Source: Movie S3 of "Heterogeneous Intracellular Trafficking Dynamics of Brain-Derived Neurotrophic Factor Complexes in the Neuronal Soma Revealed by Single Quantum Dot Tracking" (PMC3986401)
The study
The authors attach brain-derived neurotrophic factor (BDNF), the ligand of the TrkB receptor, to quantum dots (QDs, bright, photostable fluorescent particles that blink) and track single QD-BDNF complexes in cultured, live rat nodose ganglion sensory neurons, mainly in the cell body (soma).

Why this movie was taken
It is one of a set of live recordings of single complexes made about 3-12 min after a 1 min pulse of QD-BDNF and washout, at 37°C. It is a widefield view at one fixed z plane, about mid-height of the soma. Two channels were acquired simultaneously: QD-BDNF (given as green in the caption) and Alexa 488-WGA, labelling the plasma membrane; the caption does not give the membrane colour, and how the green and blue/cyan seen map to the channels is unsure. The red line is the computed track of one complex. The yellow box marks a region of interest. Stated rate 9 frames per s; the printed clock runs from -7.776 to 30.864 s over 300 frames (about 0.13 s apart); its zero is not explained. Scale bar 5 µm.

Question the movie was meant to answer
How does a single QD-BDNF complex move in the soma relative to the plasma membrane, along what path, and how steadily?

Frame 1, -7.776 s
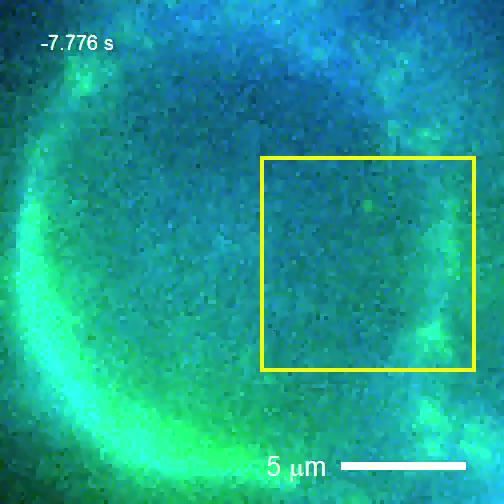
A nodose ganglion neuron, a visceral sensory cell that responds to BDNF through TrkB, is being imaged across the middle of its soma. WGA binds sugars on surface glycoproteins and so outlines the plasma membrane, while each quantum dot reports where its attached BDNF is. In neurons generally, BDNF binding activates TrkB, the ligand-receptor complex is endocytosed, and the endosome keeps signalling while dynein or kinesin motors haul it along microtubules, with pauses where it is tethered or crowded. The recording asks which of these behaviours one complex shows: lingering at the membrane, diffusing, or being carried in directed runs.

Minutes after the BDNF pulse, the soma is round and about 17 µm across, with a strong membrane signal along one flank and a thinner, patchier one on the opposite side, where neighbouring cells or debris may contribute. A faint compact spot within the boxed region, about 3 µm inside the nearer membrane, is probably a QD-BDNF complex. At this mid-height plane the upper and lower membranes should lie micrometres away, so that position suggests it is already internalised, most likely in an endosome. No track has been drawn, and one frame cannot show whether the spot moves or is the complex later followed. The dimmer part of the interior may be the nucleus, but blurred out-of-focus light leaves that open.

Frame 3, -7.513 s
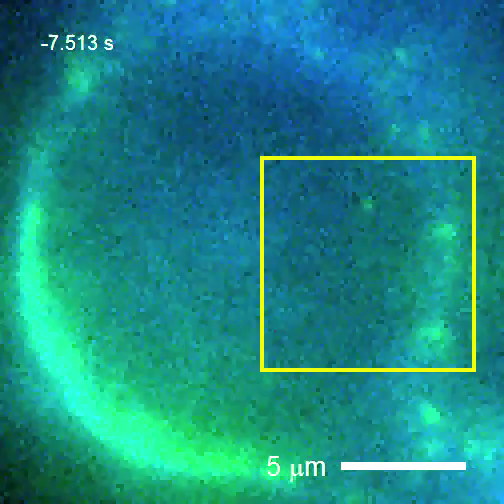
The probable QD-BDNF complex is holding its position inside the soma: over 0.26 s its spot stays in the same place to within about 0.1 µm. Its persistence makes random noise unlikely. A motor hauling an endosome steadily at 1 µm/s, a typical fast rate in other neurons, would have moved it about 0.26 µm, so a fast run in this plane is unlikely. A freely diffusing quantum dot would also wander much farther. The complex is therefore more likely confined, perhaps in an endosome that is tethered, crowded or between motor engagements, though slow drift or movement along the optical axis could be missed.

The membrane band looks narrower on the far flank while patches stand out along the nearer one, but the background falls at the same moment outside the cell as well as inside. So fast and field-wide a change is a brightness or slight focus change, not membrane remodelling. The patches are strong in the QD-BDNF signal and hardly raise the WGA signal, so clustered QD-BDNF at or near the surface is likelier than folded, WGA-rich membrane.

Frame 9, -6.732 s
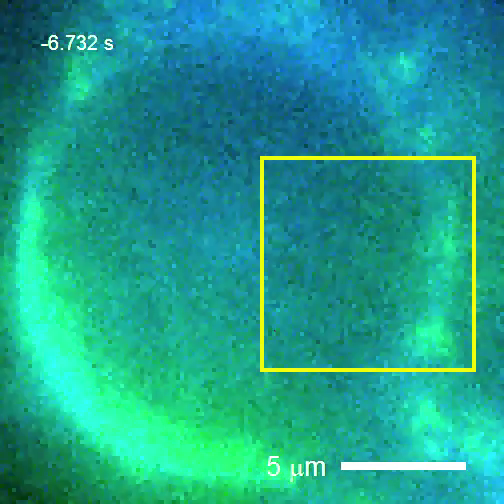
The probable QD-BDNF complex stays confined inside the soma, then drops out of view. Its spot is faint but stays within about 0.1 µm of one place until -6.861 s, which extends the pause to about 0.9 s. A steady run in this plane at even 0.5 µm/s would have carried it over 0.4 µm, so this strengthens the idea of an endosome that is tethered, crowded or not engaged by a motor.

By -6.732 s the spot can no longer be made out. Quantum dot blinking would hide the complex without moving or degrading it and is the likeliest cause: the broader look of the flanks comes with a rise in background outside the cell too, so it is not good evidence for a focus shift, although a slight one cannot be excluded from a single frame. Motor transport along the optical axis is less likely, since leaving focus within 0.13 s would probably need several µm/s. Reappearance at the same place would favour blinking over departure. The nearer membrane's patches blur but stay roughly in place, giving no clear sign of uptake there.

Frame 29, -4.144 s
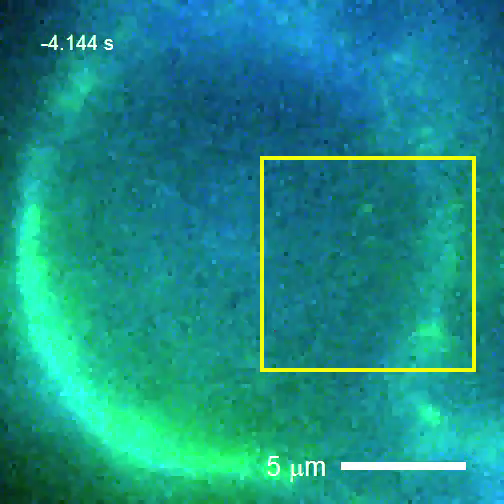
The probable QD-BDNF complex is still parked inside the soma, about 3 µm from the nearer membrane, so its pause now spans roughly 3.6 s. Its spot is back by -6.341 s at about the same site and stays within about 0.1 µm of it up to -4.144 s. This supports blinking or a brief focus shift as the cause of the earlier loss, rather than departure. The spot nearly fades again at -5.051 s and returns in place by -4.531 s, which fits the intermittent emission of a quantum dot.

Net drift in this plane is below about 0.05 µm/s, far too slow for sustained motor hauling, and free diffusion would have scattered the spot over micrometres. The complex is probably in an endosome held by a tether, by crowding or by opposing motors, none of which this movie separates. The patches on the nearer membrane stay put, with no visible uptake. No track has been drawn yet.

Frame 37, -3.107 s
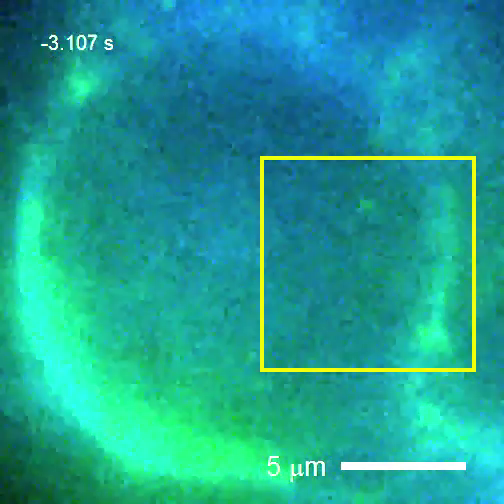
The probable QD-BDNF complex remains parked inside the soma, and its pause now lasts about 4.7 s. Its spot is visible in most of this interval and ends only about 0.1-0.15 µm from where it began, roughly one image pixel, so this is not a directed step. A displacement this small over a second is compatible with an endosome jiggling on a tether or within crowded cytoplasm, with no motor making net progress in this plane.

The spot disappears at -3.241 s and is back at nearly the same site by -3.107 s. The membrane outline is fairly sharp when the spot is missing, yet broader on the far flank when it returns. Focus therefore does not readily explain this loss, and quantum dot blinking becomes the likelier cause, although the signal is dim. Blinking also fits a label of one or very few quantum dots. The nearer membrane shows no sign of uptake.

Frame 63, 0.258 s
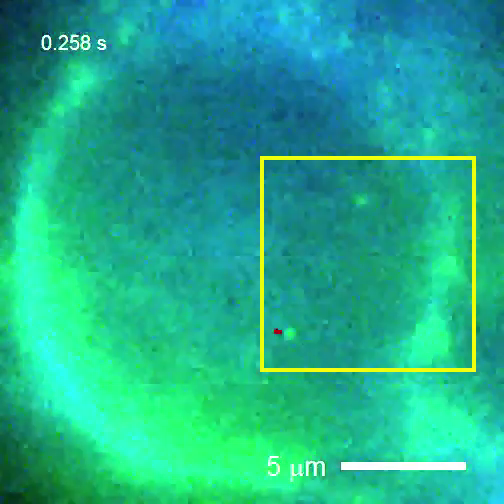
A second QD-BDNF complex has come into view deep in the soma and is already moving; this one, not the parked complex, carries the computed track. It lies about 5 µm inside the nearest visible membrane, so it is probably already in an endosome. It is absent up to -0.135 s, appears at clock zero exactly where the track begins, dims for one frame, and by 0.258 s lies about 0.5 µm farther on, toward the nearer membrane. Clock zero is therefore the start of tracking, and about 2 µm/s is fast enough for motor transport, although two clear positions cannot prove a directed run. The drawn line trails the complex by one frame. It was not seen coming in from the membrane, so it either blinked on or rose into the focal plane.

The parked complex fades, shifts about 0.3 µm over roughly 1.5 s between -2.9 and -1.4 s, then holds its new place. The membrane landmarks do not move, so this is a real small shift or slow creep during an 8 s confinement, not a sustained run.

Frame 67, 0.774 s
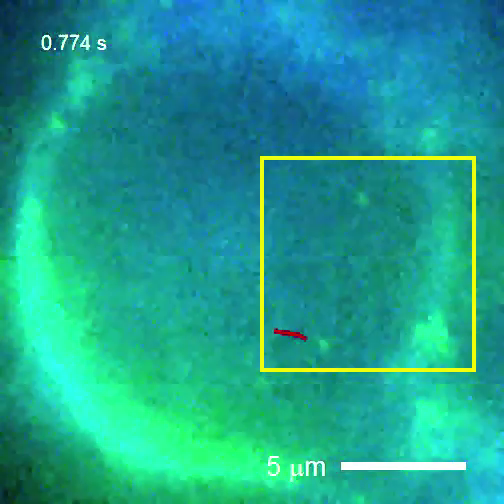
The tracked QD-BDNF complex is being carried through the cytoplasm in a directed run, most likely inside an endosome hauled along a microtubule. It advances about 1.4 µm in 0.52 s along a nearly straight, gently bending path toward the nearer flank, roughly 2.7 µm/s with no reversal. That is fast for motor transport: in sensory axons, active phases of QD-BDNF transport average about 1.5 µm/s (PMC9008462). Diffusion would rarely keep one heading over successive frames. The parked complex moves less than about 0.1 µm meanwhile, ruling out cell or stage drift.

The complex dims at 0.646 s, then reappears farther along the same line, so transport probably continued through a blink or slight focus loss. Outward movement does not identify kinesin or dynein, because microtubule polarity here is unknown.

The drawn track keeps trailing the complex by one frame, and it stops growing when the complex dims, so a stationary track end need not mean a stationary endosome.

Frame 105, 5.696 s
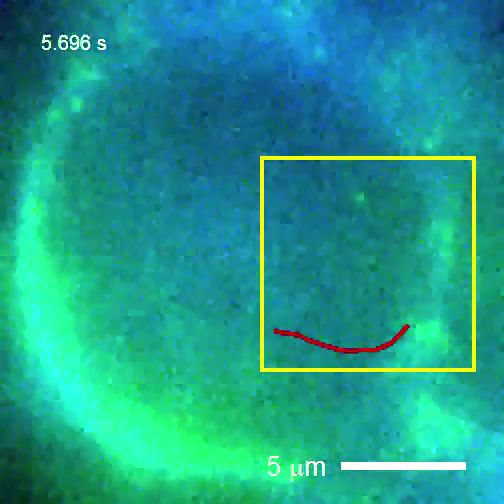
The tracked QD-BDNF complex keeps travelling outward, but its transport slows and becomes uneven. It covers about 3.7 µm in 4.9 s, averaging roughly 0.75 µm/s: near 2 µm/s until about 1.5 s, then mostly 0.4-0.7 µm/s. The track stands still near 1.6-2.2, 3.2-4.1 and 4.7-5.3 s, but each time it then leaps 0.4-0.6 µm in a single frame, and the complex is glimpsed ahead of the stalled end beforehand. Much of this apparent stop-and-go is therefore missed detection of a blinking dot; across the gaps the complex still advanced at about 0.5-0.6 µm/s. A weakly engaged or hindered motor would give such slow progress, and brief rests, probably one near 5 s, may be hidden within it.

Its path sweeps in a smooth arc without backtracking and turns beside the bright patch on the nearer flank. That fits a curved microtubule or a switch between tracks; fusion with the membrane is not shown.

The parked complex blinks yet stays within about 0.1 µm. On the far flank, another QD-BDNF spot slides about 2 µm along the membrane band in 3 s, then hovers. It could be a receptor complex diffusing in the membrane or an endosome moving just beneath it; this view cannot separate them.

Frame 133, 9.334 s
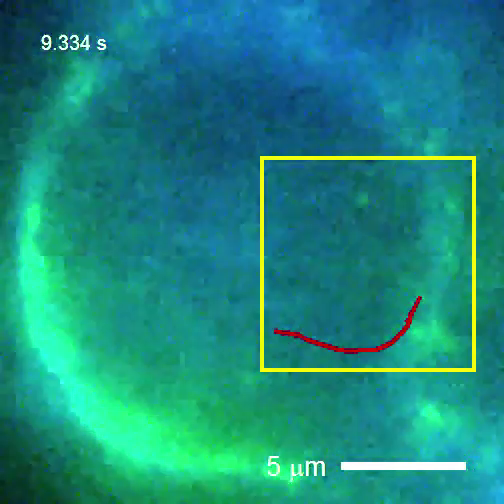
The tracked QD-BDNF complex pauses and then bursts forward, swinging round to travel alongside the nearer plasma membrane instead of straight toward it. It advances about 1.25 µm in 3.6 s: slowly, near 0.3 µm/s, until about 7.2 s, then hardly at all for about 1.5 s. It dims during that halt but brightens again at 8.69 s within about 0.2 µm of the stalled track end, so this pause is probably genuine and not just lost detection. By 9.205 s it stands out clearly about 0.6 µm farther on, a burst of roughly 1 µm/s, and the track catches up one frame later. Motors stalling or detaching and then re-engaging would give this rhythm, and keeping the same curved course suggests the endosome stayed on, or rejoined, a microtubule bending beneath the cortex.

The track end lies roughly 0.7 µm inside the WGA-labelled membrane, with no sign of fusion. The parked complex has shifted by only about 0.1 µm. The far-flank spot resumes sliding, about 1.5 µm along the membrane band in 2 s, before it is lost against the brighter membrane. A spot on the nearer flank appears repeatedly at the same site, probably surface-held QD-BDNF that blinks.

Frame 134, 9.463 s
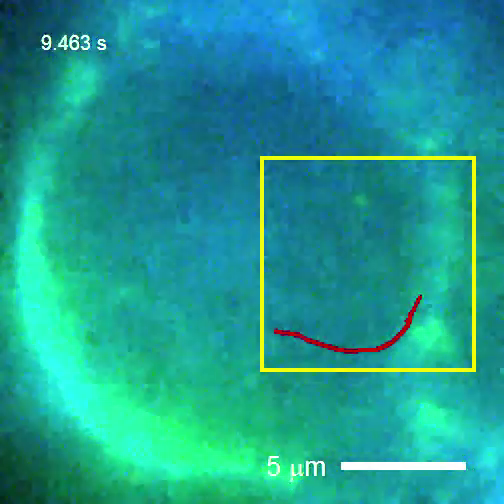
The tracked QD-BDNF complex shows no recorded movement in this 0.13 s: its track end stays at the same point beside the nearer plasma membrane, right after the recent burst. The complex cannot be picked out clearly at the track end, so a momentary rest, a blink and the one-frame lag of the track would all look the same, and one frame cannot say whether the motor has disengaged.

The parked complex shifts by about 0.1 µm and remains confined; so small a step is indistinguishable from jiggle or localization error.

The membrane band looks broader on the far flank and small spots on the nearer flank blur away, while the background rises outside the cell as well as inside it. So fast and field-wide a change reflects overall brightness or focus, not membrane remodelling, uptake or release of QD-BDNF.

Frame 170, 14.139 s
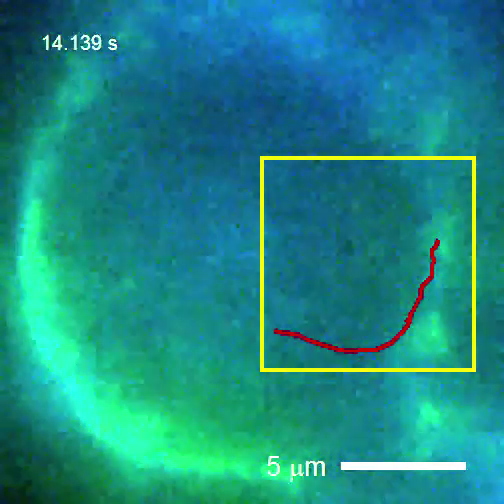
The tracked QD-BDNF complex runs along the nearer flank and then stops at the cell edge. Its track gains about 2.3 µm net by about 12.3 s: it rests until nearly 9.9 s, bursts at about 1.5 µm/s between 10.25 and 11.02 s, slows, then makes a last advance near 0.8 µm/s. The complex itself is visible just ahead of the track in several frames of the burst and again near 11.9 s, so the run is seen and not merely drawn, and it suggests motor hauling.

The path is now kinked rather than smoothly arced. An endosome switching between cortical microtubules or jostled by cortical actin could do this, but so could poorer localization against the bright membrane.

The track end now overlaps the inner part of the membrane band. A spot lingers beside it until about 13.6 s and then fades, which would fit a complex that has truly halted, by cortical capture, motor detachment or arrival at the surface. However, blinking spots occupied this stretch of membrane before the complex arrived, so the lingering spot may not be the same one, and widefield blur hides any docking.

The parked complex creeps about 0.35 µm before fading by 14.139 s, probably by blinking.

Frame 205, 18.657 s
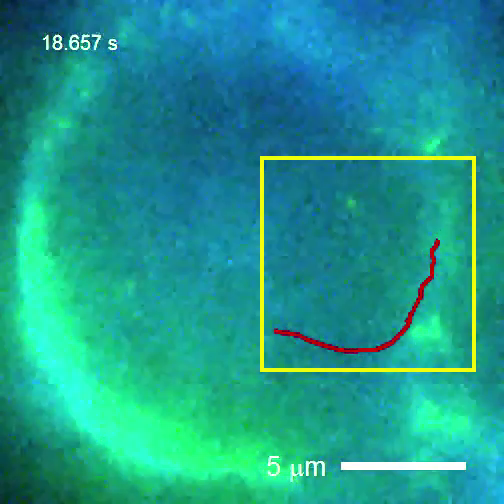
The tracked QD-BDNF complex makes no recorded progress: its track still ends at the inner edge of the nearer membrane band, stretching the apparent halt to about 6 s, against roughly 1.5 s for the clearest earlier stall. Cortical capture or loss of motor engagement could produce so long a stop. However, no lasting spot marks the track end; one flashes about 0.4 µm beyond it at 17.62 s and is gone. The complex may equally have blinked off, left focus or reached the surface, with tracking simply over.

A compact spot is clear on the same flank at 18.657 s, nearly 4 µm beyond the track end. A spot had already shone at that site near 16.8 s and no continuous path links it to the track, so it is more safely read as separate QD-BDNF at or near the membrane.

The parked complex is back by about 14.3 s and, despite fading at 15.689 s, stays within about 0.3 µm. This supports blinking for its last loss, and continued confinement. A fainter spot recurring at one site about 4 µm inside the far flank may be another stationary complex. A further spot rests at the inner edge of the far-flank membrane from about 17.4 s, a possible site of uptake, though it has not moved inward.

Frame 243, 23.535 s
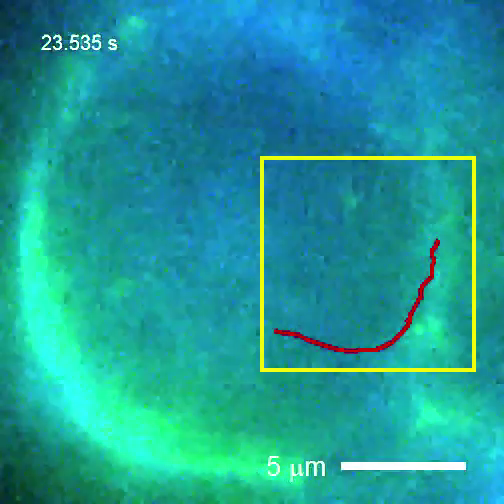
A QD-BDNF complex leaves the far-flank membrane and is carried into the cytoplasm. It rests at the inner edge of the membrane band, about 0.4 µm inside the WGA peak, until 20.324 s. It then moves inward on one heading, about 1 µm in the first second and 1.8 µm by 22.77 s, averaging 0.75 µm/s, and comes to rest about 2.2 µm inside the membrane. It dims around 21.8 s but can be followed almost frame by frame, so unrelated blinking spots are an unlikely explanation. A wait at the membrane followed by a straight inward run fits an endosome picked up by a motor soon after uptake. The moment of endocytosis is not resolved, since the complex could already have been inside a vesicle pressed against the cortex.

Farther along the same flank, a spot slides about 1.5 µm along the band in 1.5 s from 20.3 s; membrane diffusion and transport beneath the membrane both remain possible.

The tracked complex makes no further recorded progress. Its track has been unchanged for about 11 s, so lasting capture near the cortex or simple loss is likelier than an ordinary motor pause. The parked complex dims and returns in place, extending its confinement to about 31 s. The faint spot inside the far flank wanders only about 0.5 µm, supporting another confined complex.

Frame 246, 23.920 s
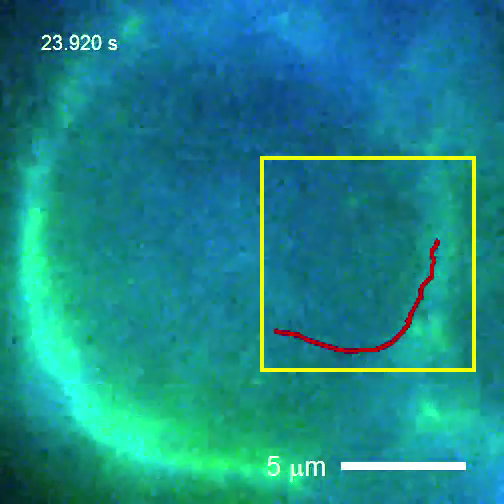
The QD-BDNF complex that had moved in from the far flank is now resting in the cytoplasm, about 2 µm inside the membrane. It is faint but stays within about 0.2 µm over this 0.4 s, so its inward run has ended in a pause; whether its motor stalled, detached or met a tether cannot be told.

The parked complex nearly disappears at 23.663 s, then returns faintly within about 0.1 µm of its earlier site, so it remains confined. The probable stationary complex deeper inside the far flank also fades and can no longer be made out clearly at 23.920 s. Blinking is the likeliest cause of these losses. The membrane band looks narrower and the haze falls at the same time, but the background drops outside the cell too, so this is a field-wide brightness or slight focus change and not membrane remodelling.

The tracked complex still has no distinguishable spot, and its track stays fixed beside the nearer membrane. So short an interval cannot separate cortical capture from lost detection.

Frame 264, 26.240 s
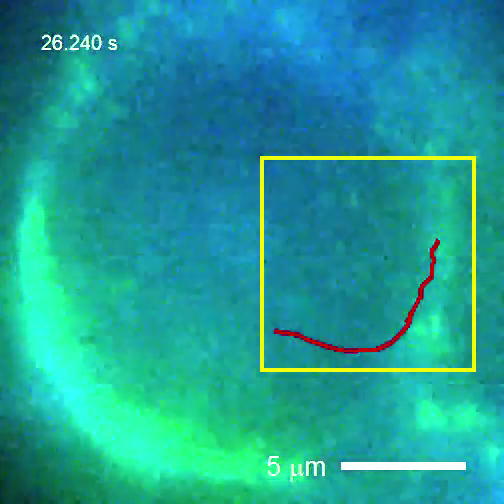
The QD-BDNF complex that had run inward from the far flank now creeps back toward the membrane. It retraces about 0.7 µm in 2.3 s, roughly 0.3 µm/s, well below its inward speed, and is visible in most frames. An opposing motor, recoil of an elastic tether or local flow of the cytoplasm could each pull it back; the slow, partial return shows that entry into the soma is not a one-way run.

The stationary complex about 3.5 µm inside the far flank is visible again from 25.081 s and stays within roughly 0.4 µm, so it has probably returned after blinking. The parked complex dims at 25.856 s, yet where visible keeps its site to within about 0.2 µm, extending its confinement to about 34 s. Two complexes held this way suggest that restraint by tethers, crowding or inactive motors may be common in this cytoplasm.

The tracked complex shows no distinguishable spot, and its track has been unchanged for nearly 14 s, so cortical capture and simple loss remain unresolved. The membrane band's changing width follows field-wide brightness changes and gives no sign of remodelling.

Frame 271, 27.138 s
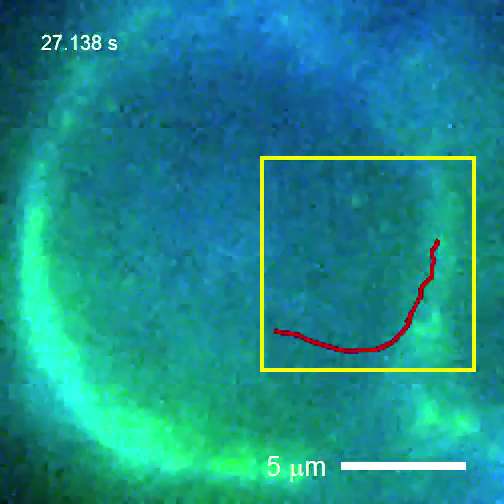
The complex that had entered from the far flank now rests beneath the membrane, as the neuron holds its QD-BDNF in place rather than carrying it. It lies about 1.3 µm inside the membrane and stays within about 0.1 µm, so its slow return has stopped short of the cortex. It was followed here from the membrane edge, through its inward run and partial return, so it is not a new complex blinking on. Holding still after moving both ways would fit an endosome caught on a tether or between opposing motors.

The parked complex brightens from 26.368 to 26.625 s, nearly fades at 26.882 s, then returns faintly within about 0.1 µm of its site, extending its confinement to about 35 s. The stationary complex deeper inside the far flank flickers within about 0.6 µm and is hard to make out by 27.138 s.

The tracked complex still has no distinguishable spot, and its track has been unchanged for about 14.5 s, leaving cortical capture and simple loss unresolved.

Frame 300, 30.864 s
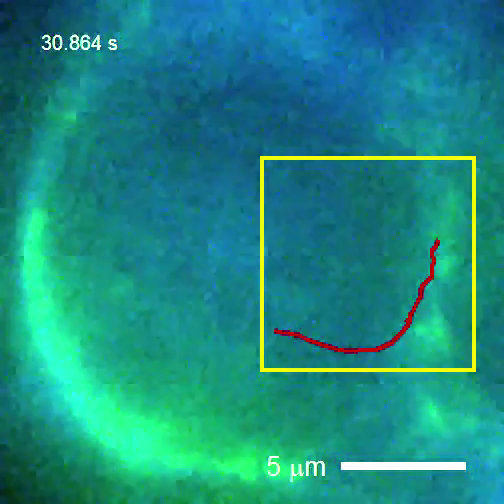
The recording ends with QD-BDNF complexes still confined and no sign that the tracked complex has resumed transport. The parked complex is visible until about 30.35 s, within about 0.2 µm of its recent site, extending its confinement to roughly 38 s, and is gone at 30.864 s. Blinking is likelier than departure, although the background dims at the same time.

The complex that entered from the far flank keeps its place beneath the membrane, blinking, until about 30.0 s and is not distinguishable at the end. A spot in the membrane band nearby cannot be linked to it, so return to the surface is unproven. A faint spot about 3.5 µm inside the far flank is probably the other stationary complex.

The tracked complex travelled about 9.4 µm in roughly 12.2 s, averaging about 0.77 µm/s, which is best explained by uneven motor transport of an endosome along curved microtubules. Its track has been unchanged for some 18 s at the inner edge of the nearer membrane, leaving cortical capture, surface recycling and simple loss of detection unresolved.

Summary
BDNF bound to TrkB is generally endocytosed, and motors then haul the signalling endosome along microtubules, with pauses. In this soma, carried and held complexes probably coexist. One complex stayed nearly parked about 3 µm inside the nearer membrane from -7.776 s to about 30.35 s, blinking repeatedly. It wandered slowly and had crept inward about 0.65 µm by 23.5 s while membrane landmarks held still.

The tracked complex appeared at clock zero, deep in the cytoplasm, and ran outward at up to about 2.7 µm/s. It then slowed to about 0.5 µm/s, paused near 7.2-8.7 s, burst forward at roughly 1-1.5 µm/s and curved round to follow the nearer membrane. Its track stopped at the inner edge of the membrane band at about 12.3 s and never lengthened again. Uneven motor transport of an endosome explains this best, although motors, microtubules and endosomes are unlabelled. Its fate at the cell edge is unknown.

On the far flank, another complex left the membrane edge at 20.3 s, ran 1.8 µm inward in 2.4 s, then crept part of the way back and rested.

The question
The movie answers this partly. Path and steadiness are fairly clear. The complex moved from deep cytoplasm toward the membrane, then alongside it, covering about 9.4 µm in roughly 12.2 s with no large reversal, averaging about 0.77 µm/s. The frames from 0 to 0.774 s show the spot itself moving, and it is glimpsed just ahead of the track many times later, most clearly at 9.205 s. Speed was uneven, but not every halt of the drawn track is a real stop: several end in a one-frame leap of 0.4-0.6 µm, which means the dot went undetected while it moved on slowly. The halt at 7.2-8.7 s is the best candidate for a true pause, because the complex reappears in place. Docking, recycling and the instant of uptake are not resolved at this single plane.

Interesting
1. The parked complex crept about 0.65 µm inward in 31 s while another complex crossed the soma. Its wandering corresponds to diffusion of only about 0.002 µm²/s. It may sit in a tethered or crowded endosome within slowly shifting cytoplasm. The creep is fairly certain, its cause is not. Marking endosomes with Rab5 or Rab7, depolymerising microtubules or actin, and depleting ATP would separate these causes.

2. The track is smooth in the cytoplasm but kinked beside the membrane. The complex may have passed from microtubules to cortical actin and been captured or recycled. Confidence is low, since localization worsens against bright membrane. Labelled microtubules and actin, 3D tracking, and a pH-sensitive BDNF or surface quencher would test this.

3. The far-flank complex waited at the membrane, ran inward at about 0.75 µm/s from 20.324 to 22.77 s, then returned about 0.7-0.9 µm at roughly 0.3 µm/s. The movement is well supported, because the spot can be followed almost frame by frame. That it shows transport soon after uptake is a reasonable guess, and opposing motors or an elastic tether could explain the return. Dynamin or dynein inhibition and a surface quencher would test both.

4. Spots also slid along the far-flank membrane band, one covering about 4 µm between roughly 0.1 and 7.6 s with a rest midway. Surface diffusion and transport just beneath the membrane would look alike here; a surface quencher would separate them.

